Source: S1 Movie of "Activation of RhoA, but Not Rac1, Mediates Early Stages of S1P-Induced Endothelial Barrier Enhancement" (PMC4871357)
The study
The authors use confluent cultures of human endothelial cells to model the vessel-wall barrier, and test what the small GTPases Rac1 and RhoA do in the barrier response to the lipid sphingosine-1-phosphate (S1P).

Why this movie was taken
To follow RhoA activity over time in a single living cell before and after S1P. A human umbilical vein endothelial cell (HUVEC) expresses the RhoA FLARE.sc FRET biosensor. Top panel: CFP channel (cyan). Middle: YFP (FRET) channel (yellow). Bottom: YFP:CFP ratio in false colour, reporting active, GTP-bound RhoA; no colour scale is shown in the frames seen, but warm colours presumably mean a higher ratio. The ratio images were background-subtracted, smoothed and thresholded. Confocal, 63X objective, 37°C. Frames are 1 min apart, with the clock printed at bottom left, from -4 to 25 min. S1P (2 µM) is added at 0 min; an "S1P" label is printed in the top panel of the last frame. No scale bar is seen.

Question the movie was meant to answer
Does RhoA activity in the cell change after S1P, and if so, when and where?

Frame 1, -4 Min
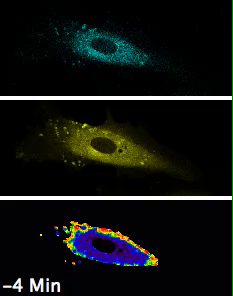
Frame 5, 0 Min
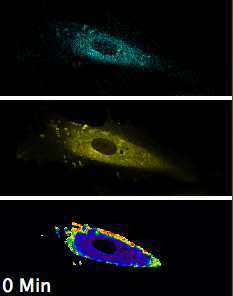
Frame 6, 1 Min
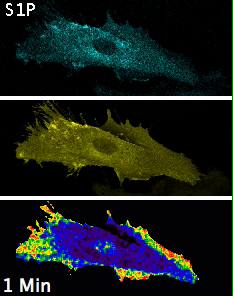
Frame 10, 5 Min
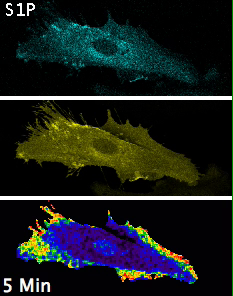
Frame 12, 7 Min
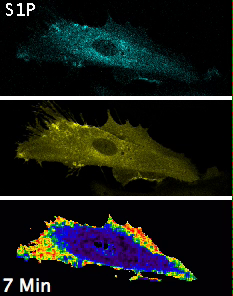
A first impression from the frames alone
Two abrupt plane changes bracket the only candidate RhoA response, and the second gives a built-in test of it. Seen: between 0 and 1 min the adherent footprint appears with high ratio at the broad end and margins. Between 6 and 7 min, with no new stimulus, basal fibres dim, the nucleus empties and the ratio rises at the broad end and along the upper flank. Inference: the second step shows that a change of plane alone can probably raise the ratio in thin regions by a visible amount. Basal structures cannot come into focus through cell flattening alone, because the adherent base does not move, so stage or focus movement is likelier. Rapid, sustained peripheral RhoA activation within the first minute is still possible and would be the main biological result. The 6 to 7 min pair could be used to estimate how much of the 1 min pattern depends on focus.

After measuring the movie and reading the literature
Focus jumps mimic the S1P RhoA response
In this one filmed cell, the red rim read as RhoA switching on after S1P can largely be explained by an abrupt shift of the imaged plane: the ratio follows how dim the donor signal is, and a later shift with no new stimulus changes it in the same intensity-dependent way.

What is untested comes first: no vehicle, z-stack, locked focus, inert sensor or raw data are available, and only 1 of the paper's 5 cells is shown. The cause of the plane shift is therefore inferred, and nothing here says that S1P fails to activate RhoA.

The movie seems to show RhoA turning on at the cell edge: within a minute of S1P a small blue cell body becomes a full footprint with a red and yellow rim. At that step, CFP at the broad end rises about tenfold while perinuclear CFP stays constant; a neighbour appears in the same frame and adherent fibres sharpen. The faint YFP outline before S1P already matches the later footprint. The cell did not grow; the optical section most likely moved to its base. At 6 to 7 min a smaller jump goes the other way, with two smaller steps at 11 to 13 min and no stated new stimulus.

The 6-7 min jump is the built-in control the first reader proposed. The same pixels go from 3.39 to 4.60, and the change in CFP alone predicts 75 to 89% of that rise. At the S1P jump, 1603 pixels measurable on both sides fall from 4.11 to 2.46; a curve from pre-S1P frames predicts a fall to 2.79. Of 1536 warm pixels at 1 min, only 8 had been above the mask before S1P. The rim was uncovered, not seen to switch on. This corrects the first reader, who took the first step as a candidate rise.

At matched CFP the ratio after S1P differs from baseline by 0.006 index units (-0.052 to 0.059). An injected 10% rise gives 0.085 and 30% gives 0.195. So a uniform 20-30% rise is excluded. An edge-only rise is much less constrained: about 20% would fit. Some measurements lean against me: dim bins (22-28 counts) rise by 12% while middle bins fall by 17%, and the baseline curve under-predicts the warm fraction, though equally before S1P.

The source paper shows this cell as Fig 7A, baseline in the higher plane and S1P in the basal plane, with a five-cell mean of about +30%, and concludes that RhoA activity shifts to the borders. Focus is not discussed. Phospho-myosin, border actin and vinculin and an earlier biochemical assay independently support Rho signalling after S1P. False ratios at thin edges are already described in PMC8418531; only this instance is new. It is an artefact of interest to readers of Fig 7, not a biological finding.

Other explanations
A. S1P activates RhoA at the periphery within 1 min and this is the main cause of the 1-min pattern (about 12%). For: pMLC rises by 1 min and is blocked by Rho inhibitors (Fig 8); F-actin and vinculin rise at borders at 10 min (Fig 9); Fig 7B +30% in 5 cells. Against: no excess at matched CFP beyond about 10%, 1528 of 1536 warm pixels without baseline, co-visible pixels fall. A hidden edge-specific component of up to about 20% is compatible with the data.

B. Real spreading or flattening, then contraction, makes the steps (about 7%). For: the group reports S1P-induced lamellipodia. Against: matching pre-S1P outline, fixed fibres change contrast, neighbour changes in the same frame. The neighbour also received S1P, so its synchrony discriminates only at 6->7.

C. Gain or laser change (about 2%). Against: perinuclear CFP constant while the broad end rises about tenfold.

D. Splice or different cell (<1%). Against: same outline and sub-pixel registration.

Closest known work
Nearest: PMC8418531 (passages opened): noisy division and wrong background subtraction give false ratio gradients at thin cell edges. Same: false high ratio where cells are thin and dim. Left as new: only that this published cell shows it, made visible by a second, unstimulated plane jump; no new principle.

PMC4871357 (source, opened): reads the same pattern as RhoA activation.

PMC4320108 (same group, passages opened): S1P activates RhoA by G-LISA and increases lamellipodia; says the assay lacks spatial data.

PMC4857094 (passages opened): RhoA/B/C FRET in HUVEC, RhoA/C starting at the periphery with nocodazole; no S1P passage returned.

PMC4592971 (passages opened): RhoA sensor mainly active at the HeLa periphery with histamine; uses a non-binding probe and a ±3.5 µm slice, which would blunt this artefact.

Szulcek 2013: cited by the source, not opened.

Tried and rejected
Gain change (perinuclear CFP constant). Lateral drift or splice. Spreading into view (pre-S1P outline). Pixel-only confidence interval from a check, replaced by a bootstrap that refits the curve. Edge-specific excess: not detected, but the test is weak (interval -0.092 to 0.180). Matching on YFP or mean CFP+YFP with independent frames: bins move both ways, no uniform rise. Raw-panel YFP/CFP at the pre-masked broad end: 2.8-3.6 before, 2.2-2.4 at 1-6 min, 2.7-3.2 from 7 min; CFP there is about 3 counts before S1P and display-clipped, so weak. Seven literature searches found no published comment on this movie.

